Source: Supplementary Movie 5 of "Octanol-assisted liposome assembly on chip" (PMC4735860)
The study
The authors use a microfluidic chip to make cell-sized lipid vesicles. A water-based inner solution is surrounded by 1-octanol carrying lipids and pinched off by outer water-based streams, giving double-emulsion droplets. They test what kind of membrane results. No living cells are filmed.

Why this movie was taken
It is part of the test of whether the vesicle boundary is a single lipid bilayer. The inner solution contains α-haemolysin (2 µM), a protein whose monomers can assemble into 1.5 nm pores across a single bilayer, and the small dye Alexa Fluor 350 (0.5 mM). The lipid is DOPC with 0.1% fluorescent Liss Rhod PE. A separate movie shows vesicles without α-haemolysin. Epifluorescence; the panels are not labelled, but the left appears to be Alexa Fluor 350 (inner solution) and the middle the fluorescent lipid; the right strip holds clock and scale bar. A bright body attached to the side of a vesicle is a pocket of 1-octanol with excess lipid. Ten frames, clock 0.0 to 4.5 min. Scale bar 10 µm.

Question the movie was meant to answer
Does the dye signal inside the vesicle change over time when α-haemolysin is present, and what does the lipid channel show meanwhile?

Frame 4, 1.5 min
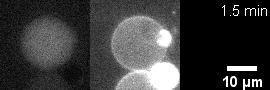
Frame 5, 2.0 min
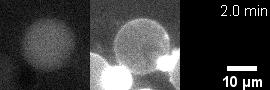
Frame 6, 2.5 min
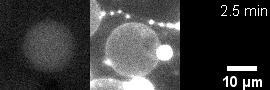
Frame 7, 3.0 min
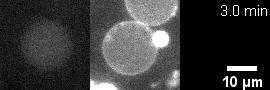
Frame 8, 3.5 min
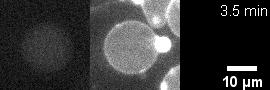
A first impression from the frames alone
Dye loss per remaining molecule keeps rising, so the amount falls almost linearly to empty. The notes give Alexa above bath as about 75, 66, 53, 42, 30, 14 and 6% of start from 1.5 to 4.5 min. The fractional loss per half-minute rises from about an eighth (1.5-2.0 min) to more than half (3.5-4.5 min). A fixed number of pores, or bleaching, gives a constant or slowing fractional loss. Inference: conducting area grows throughout, by continued heptamer assembly, by octanol draining and exposing more spannable bilayer, or both. The shape of the curve may therefore report pore insertion kinetics. Caveat: the last points are dim, so an error in the bath level would distort their fractional rates.

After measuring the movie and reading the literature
One vesicle empties faster and faster as it leaks
In the single toxin-containing vesicle that can be followed, little dye leaks for two minutes and then the remaining dye escapes at an ever higher fractional rate, so its membrane appears to become leakier with time; what makes it leakier is untested.

A vesicle with a fixed number of pores loses a constant fraction of its dye per unit time. The one toxin vesicle that can be followed in Movie 5 does not. Its dye falls to 75, 68, 56, 43, 30, 14 and 5% of start from 1.5 to 4.5 min, so the first reader's numbers stand. The raw fractional rate rises from about 0.1-0.2 to 0.7 per minute by 3.5 min and about 1.5 by 4.0 min.

Could the bath level create this? Four definitions leave the rise intact, as does lowering the bath by 20 levels, up to 4.0 min. A synthetic exponential placed into the same frames came back with a flat rate at 0.3 and 0.5 per minute. The same test produced falsely high rates below about five grey levels, so I do not use the final half-minute. The no-toxin vesicle of Movie 6 falls only to 69% and slows. Dividing by it gives a near plateau to 2 min, then an accelerating fall; 'almost linear' describes only the raw 1.5-4.5 min stretch. Neither a line nor a steadily rising rate fits the whole corrected trace well.

What is seen is rising fractional loss in 1 of 1 vesicle. That permeability rose is inference, and the cause is untested. Continued pore assembly is the leading candidate, because monomers were enclosed at formation and an accumulating pore former is expected to give sigmoid release (for Bax). Octanol leaving the membrane is a serious rival: the paper's Fig. 2 places pocket budding at 1-5 min, and here the pocket stands further out from 2.5 min, as loss speeds up. Against it, pocket area and rim brightness show no trend. After 3.5 min, contact with neighbours and contraction leave room for a non-protein defect. The outline also shrinks about 6% in radius after 2.5 min, unlike the control.

The paper shows this vesicle in Fig. 4a and plots only a population mean, fitted as exponential. Each point averages possibly different liposomes within one s.d.. Averaging could hide delayed curves, but the published mean gives no firm support for acceleration, and one vesicle cannot show what is typical. Neighbours are cut off and were not counted.

Delayed release by assembling pore formers is known; I found no report of an accelerating single-vesicle trace for alpha-haemolysin in these liposomes. Individual traces from raw data, several toxin concentrations and preassembled pores would decide.

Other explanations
1. Octanol leaving and exposing more spannable bilayer (about 25% as main cause; can act together with assembly). For: the paper's Fig. 2 shows side pockets budding off over 1-5 min, the same time scale; pocket centre distance is 25-27 px in frames 1-4 and 29-31 px in frames 6-10, as loss speeds up. Against: pocket area and rim lipid brightness (153-169) show no trend, and pocket distance falls from 31.3 to 29.0 px while the rate keeps rising; rotation in projection also affects this distance.
2. Non-protein defect or large late pore from contact or contraction (about 15%, mainly after 3.5 min). For: step to 1.5 per min in frame 9 with neighbour contact. Against: the raw rate already rose from .08 to .72 per min before frame 9; the outline stays closed.
3. Vesicle swapped between frames (about 5%). Pocket size argues against it; not airtight.
4. Self-quenching or nonlinear display (about 5%). Gamma only rescales log-rates after offset removal, and the rate rises at low dye, where quenching is weak (inference).
5. Bath error (under 3% for 1.5-4.0 min) or bleaching/defocus (under 2%): checks. Bath error is a real problem for the last interval only.

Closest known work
Nearest in system: PMC4735860 (source, opened): same vesicle, leak reported, exponential mean. Left as new: the accelerating trace of this one vesicle and its late contraction.
Nearest in mechanism: PMC3457932 (opened): Bax-driven release from outer-membrane vesicles with lag; model separates exponential (stable agent) from sigmoid (accumulating agent). Differs: other protein, bulk populations; its protein-free liposomes were monophasic.
PMC9457685 (opened): perfringolysin O on single ~170 nm liposomes; delayed release, further toxin binding after poration so that multiple pores eventually form. Differs: other toxin, selected one-step releases.
PMC10068607 (opened): alpha-haemolysin in large oil-capped pseudo-vesicles; exponential with time constant 5.9e4 s, of which the early, nearly linear part was fitted; toxin delivered by small vesicles. No acceleration in passages read.
PMC12489898, PMC7322398, PMC10953582 (opened by keyword): nothing on this curve shape. Older single-vesicle lysenin and magainin work is recalled only; not found.

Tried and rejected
Four bath choices and bath lowered by up to 40 levels: rise to 4.0 min survives. Synthetic exponential inserted in the real frames: recovered flat at .3 and .5 per min, but false high rates below about 5 levels, so the last interval is dropped as evidence. Linear loss over the whole movie: rejected after bleach correction. Defocus, clipping: not found. Pocket growth or rim thinning: not found. Neighbours as repeats: tried, cut off by the frame, not usable. Sigmoid in the Fig. 4c mean: hint only. Free disc fit failed in frames 9-10; fixed-size disc used instead.

